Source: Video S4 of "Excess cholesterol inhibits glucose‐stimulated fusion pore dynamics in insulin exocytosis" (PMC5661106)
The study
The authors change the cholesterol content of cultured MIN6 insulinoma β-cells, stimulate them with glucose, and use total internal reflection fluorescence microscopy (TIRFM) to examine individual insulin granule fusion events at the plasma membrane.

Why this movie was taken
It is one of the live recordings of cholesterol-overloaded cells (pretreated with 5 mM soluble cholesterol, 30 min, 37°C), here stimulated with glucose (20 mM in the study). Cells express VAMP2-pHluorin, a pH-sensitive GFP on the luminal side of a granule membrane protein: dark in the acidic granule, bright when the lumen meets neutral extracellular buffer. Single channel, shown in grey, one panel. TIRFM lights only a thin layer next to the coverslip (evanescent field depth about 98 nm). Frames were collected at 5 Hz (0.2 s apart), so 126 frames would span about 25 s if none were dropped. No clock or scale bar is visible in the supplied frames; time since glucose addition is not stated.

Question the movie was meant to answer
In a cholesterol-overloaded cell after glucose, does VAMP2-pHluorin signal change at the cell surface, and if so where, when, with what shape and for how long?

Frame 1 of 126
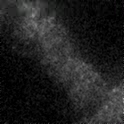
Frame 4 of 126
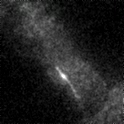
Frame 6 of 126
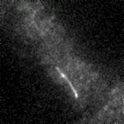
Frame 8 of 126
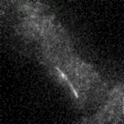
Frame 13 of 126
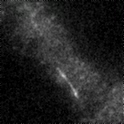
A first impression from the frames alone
A whole line, not a single round granule, becomes neutral almost at once. Seen: the site is barely brighter at frame 3. At frame 4 an intense body carries a short arm and a long, beaded, hooked arm that together span a sizeable part of the footprint. A single fusing granule normally gives a round spot and then a spreading halo. Inference: the reach in about one frame interval seems too great for VAMP2 diffusion. Proton escape along an already continuous lumen would be fast enough, as in a preformed tubule, a chain of pre-fused granules or a VAMP2-bearing endosome. Two alternatives remain: VAMP2 channelled along a membrane fold, and an extended compartment that neutralises without a surface pore. The compartment has not been identified.

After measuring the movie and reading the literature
Long line lights up fast, tip slightly later
In one cholesterol-loaded insulin cell, a single line about 7 micrometres long became fluorescent within about 0.4 seconds, with its far tip reaching full brightness one frame after the rest, most simply because an already connected chain of granules or tubule opened to the outside, as the authors already proposed.

The tests that would name the mechanism are missing. This movie has no pH-insensitive label, insulin cargo, external dye or faster imaging. What follows is one event in one cell.

A single VAMP2-pHluorin granule normally flashes as a round spot, as in Figs 1B, 4 and S1. Here a line appears. Frames 1 and 2 are empty. Frame 3 has a weak spot at the future body, about 8 noise SD, with a trace of short arm, while mid-line and tip are at noise. In frame 4 both arms are lit over about 38 pixels, some 7 um, and the line does not widen afterwards. Drift and repeated frames do not explain it, and the authors' montage shows the same sequence.

'Almost at once' holds at 0.4 s but hides an order. From frame 4 to 5 the body dims while the tip more than doubles. Along the long arm the frame 4/frame 5 ratio falls steadily to 0.42 at the tip; clipping can only have reduced this lag. One measurement goes against a simple front from the body: the short arm shows no frame-4 lag. The opening may lie off-centre, the arms may conduct differently, or the tip may gain separately.

Speed argues against VAMP2 moving in membrane. At about 0.1-0.3 um2/s (established knowledge) it would not reach a tip 4.5 um away; a rough model needs 50-100 um2/s. Neutralisation along an existing lumen is the best inference, about 70%. The lumen may be a granule chain or a VAMP2-bearing tubule; the pixels cannot tell. Fast sequential fusion and axial movement of the tip remain possible contributors.

Four shorter tubes in cholesterol movie S3 light in one or two frames, and their gradients are too small and inconsistent to repeat the lag. None of 21 elongated detections in control movie S1 is a new line, and S2 has none. One control movie cannot set a frequency; Fig 5G does, with a fourfold rise under cholesterol.

The paper already presents this event in Figs 5B and S2A, calls it compound exocytosis 'all at once' and proposes granules fused before one pore opens. The nearest other paper opened, PMC11795275, detects beta-cell compound events from multiple and longer flashes, not lines. Only the graded onset is added, seen in 1 of 1 line, and the Video S4 legend's 'elongation' partly anticipates it. Interest is low.

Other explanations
1. Rapid sequential fusion, or a distal granule or bead joining at frame 5 (about 12%). For: extra tip bead at frame 5, short arm without lag. Against: the whole line is already lit in frame 4, and the long-arm ratio falls gradually rather than only at the tip.

2. VAMP2 channelled along a membrane fold or cell edge (about 5%). For: margin position; body loses as tip gains. Against: far too slow; tip-box gain +3868 exceeds body-box loss -1359.

3. Extended compartment neutralised without a surface pore (about 5%). No dye, so not excluded. A weak diffuse halo appears by the body at frame 4 (about +25-30 grey, still +17 late), but it is not proof of VAMP2 release: it may be scattered or out-of-focus light.

4. Tubule, or only its tip, moving axially into the 98 nm field (about 6%). For: hook and tip change shape. Against: abrupt onset from a point and then a fairly fixed outline.

5. Camera, codec or dropped-frame artefact (about 2%). Against: Fig S2A, duplicate and drift checks. S3 timing agrees with 5 Hz: 37 frames for a printed 7.2 s.

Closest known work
PMC5661106 (opened): same event, same pre-fused-granule explanation and control frequency. Left as new: only that the onset is graded along the long arm within 0.2-0.4 s, against 'all at once' in Fig 5B; Video S4's word 'elongation' partly covers even that.

PMC11795275 (opened, Results and Discussion): beta-cell TIRF with tPA-GFP and NPY cargo. Compound events are called from multiple and longer flashes, with TEM of joined granules in INS-1 cells. The part I read has no VAMP2 lines, no cholesterol and no spread along a line.

PMC3913683 (opened at keywords): synaptophysin-pHluorin events of microvesicles in beta cells; keyword search gave no relevant tubule or compound passage.

PMC5681557 (abstract opening only): mast-cell granules fusing to form a channel; different cell and probe.

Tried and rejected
- S3 as a repeat of the tip lag: thirds at onset read 0.49/0.36/0.28, 0.31/0.17/0.11, 0.69/0.47/0.42 and 0.49/0.62/0.64 of plateau. Some gradient, in either direction with arbitrary end order, on 9-12 px tubes in a highly compressed video; not counted as a repeat.
- Symmetric front from the body: not supported, because the short arm has no frame-4 lag.
- Comparing automatic counts between S1 and S3: dropped, since 0 of 21 S1 detections were new lines on viewing, and movie scaling differs.
- Halo as proof of VAMP2 release: dropped; present from frame 4 and persistent.
- Hook shift as the cause of the lag: the wide box still doubles, though real shape change at the tip remains possible.
- Saturation as the cause of the lag: rejected by location of clipped pixels.
- Simple VAMP2 transfer from body to tip: rejected on signal balance.

